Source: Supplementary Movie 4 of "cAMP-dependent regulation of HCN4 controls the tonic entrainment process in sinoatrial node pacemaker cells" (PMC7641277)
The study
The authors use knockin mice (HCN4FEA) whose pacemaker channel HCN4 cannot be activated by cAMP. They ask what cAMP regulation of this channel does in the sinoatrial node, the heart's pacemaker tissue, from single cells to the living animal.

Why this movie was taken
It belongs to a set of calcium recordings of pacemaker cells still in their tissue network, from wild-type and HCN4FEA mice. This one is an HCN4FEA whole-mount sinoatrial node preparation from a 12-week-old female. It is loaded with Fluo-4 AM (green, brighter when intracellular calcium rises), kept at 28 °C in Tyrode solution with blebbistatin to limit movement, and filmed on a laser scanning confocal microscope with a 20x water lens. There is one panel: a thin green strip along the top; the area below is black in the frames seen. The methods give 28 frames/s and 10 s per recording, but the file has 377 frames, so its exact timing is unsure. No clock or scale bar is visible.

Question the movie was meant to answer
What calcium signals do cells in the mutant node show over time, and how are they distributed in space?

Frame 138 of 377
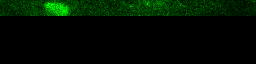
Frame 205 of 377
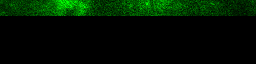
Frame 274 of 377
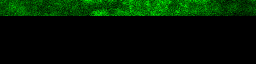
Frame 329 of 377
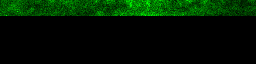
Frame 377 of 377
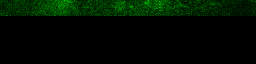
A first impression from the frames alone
Strong local release recurs on about every second beat while the strip-wide beat stays 1:1. The notes describe release as variable and say large releases tend to be followed by small ones. The kymograph shows more order than that. At this site strong release follows the beats at 126, 163, 199, 254, 292, 328 (part of the line) and 365. It is weak or absent after 107, 144, 181, 218, 236, 273, 310 and 347. This is close to a 2:1 pattern with one slip, where two beats (218 and 236) pass before release returns. Before frame 107 the pattern is less clean. Strip-wide transients continue every 18-19 frames with no dropped beat. Local alternans of this kind is expected when sarcoplasmic reticulum refilling or ryanodine-receptor recovery takes longer than one cycle but less than two. I infer that the release apparatus here sits near that limit. In that case a snapshot of a 'silent' or 'active' stretch would depend on which beat was sampled.

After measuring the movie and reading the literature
Calcium release spots skip beats to recover
In one recording of mutant pacemaker tissue, a patch that gave a strong burst of calcium rarely gave another on the next heartbeat (1 of 26 chances at four spaced sites), so neighbouring patches fired about every second or third beat while the tissue beat every time.

First, what is missing. Pacing, store and voltage tests cannot be run on this file, there is no matched wild-type strip, and the pattern was not found in four of five other movies. Everything below concerns one recording, plus one relative.

The strip beats regularly: 20 upstrokes, 18-19 frames apart, none missed. Between x=25 and 125, patches and short waves of stronger release ride on that beat. At the reader's line, strong release falls on beats 2, 4, 7, 9, 11, 14, 16 and 20, never two running. The effect survives without subtraction, and lag-1 correlation is negative at all ten sites (mean -0.49; 0 of 5,000 shuffles).

It is beat skipping, but not strict alternans at this line. Lag-2 is not significant (p=0.16), gaps run from two to four beats, and random firing with a one-beat refractory rule reproduces it. At four spaced sites the chance of a strong release is 1/26 on the next beat, 9/24 after two, 11/15 after three, 3/3 after four. A looser threshold gives 4/30 on the next beat. Five of 29 peak-to-peak intervals are shorter than 25 frames, each including a small peak; among large peaks none of 21 is. Recovery is therefore graded.

Neighbouring patches differ. At x=70-80 release is near period 3 (0 of 3,000 shuffles over all sites and lags), beyond what simple refractoriness gives. At x=95-115 it alternates for nine beats and slips; this is weaker (field-wide p=0.03).

Most releases follow the upstroke by 3-8 frames, so I infer beat gating with slow local recovery. Whether this is store refilling or receptor recovery is untested. The upstroke in the releasing stretch is smaller than at the dark strip end, so it may be haze from neighbours, and this may be a nonfiring cell driven by firing ones.

In Movie 6, 6 of 6 waves occur on alternate background beats. The source calls such waves temporally unrelated to neighbours' transients; this cell does not fit that. Movie 5 does not skip. The most variable blocks of Movies 2 and 3 show nothing (lag-1 -0.04 and -0.06), though half-rate Movie 4 still tests positive (-0.50). Wild-type Movie 1 gives -0.26, small and possibly a sampling effect. I therefore claim nothing about the mutation.

The source counts cells and gives no release sequence. Post-release refractoriness with skipped responses is known in pulmonary-vein sleeve cells, and out-of-phase subcellular alternans in atrial cells. What remains new is side-by-side patches with different skipping sequences in spontaneously beating node tissue.

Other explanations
1. Strict period-2 alternans (the first reader's wording): about 10% at x=55; not significant there. A 9-beat stretch at x 95-115 fits better, but its field-wide p is 0.03 over the whole movie and 0.15 from frame 106.
2. Waves wandering across the line by chance: about 10%. Waves do move (x 50 to 75 after beats 2, 11, 14), so sites are not independent; but lag-1 is negative at all 10 sites.
3. Nonfiring cell whose waves are triggered or reset by firing neighbours: 40-50%, compatible with the best explanation. The upstroke in the releasing stretch on low-release beats is 15-18 units against 25-27 at the dark strip end, so it may be out-of-focus haze. That this site itself beats 1:1 is not shown.
4. Free-running wave oscillator only loosely tied to the beat: about 15%. Latency clustering (R=0.76) is against it; 4 of 33 late events and Movie 5's regular waves are for it.
5. Subtraction, saturation, duplicated frames, bleaching: under 3%.

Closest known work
Nearest opened: PMC3930634, mouse pulmonary-vein sleeve cells. Same: after a Ca rise a cell may be refractory to the next stimulus, and neighbours are partly paced or alternate. Differs: electrical pacing, whole-cell scoring, other tissue.
PMC9855423 (opened), paced rabbit atrial myocytes. Same: subcellular regions alternating out of phase, release refractoriness. Differs: cell type, imposed pacing, period 2.
PMC3563653 (opened): model in which slow receptor recovery gives alternans. Mechanism only.
PMC3695077 (opened), rabbit node cells: SR refilling helps set local-release period; no skipped-beat recovery curve in passages read.
PMC13174630 (opened): heterogeneous local Ca signals in intact mouse node and 1:1 capture tests; no local n:1 release in passages read.
PMC9665107 (Bychkov 2020): not openable; prior report there not excluded.
Left as new: different local beat-skipping sequences side by side in spontaneously beating HCN4FEA node, from one recording, and a 2:1 wave cell in Movie 6.

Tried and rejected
Strict period 2 at the kymograph line (lag-2 p=0.16). One-beat refractoriness as a full account (fails at x=75). An absolute 'never on the next beat' rule (1/26, or 4/30 at a lower threshold; small peaks recur within 25 frames in 5 of 29). Subtraction artefact (raw r=-0.66). Alternation of the tissue beat (none seen). Generality: most variable blocks of Movies 2 and 3 show no skipping; Movie 1 shows a weak negative lag-1 that I cannot separate from sampling. Store refilling against receptor recovery cannot be split here.

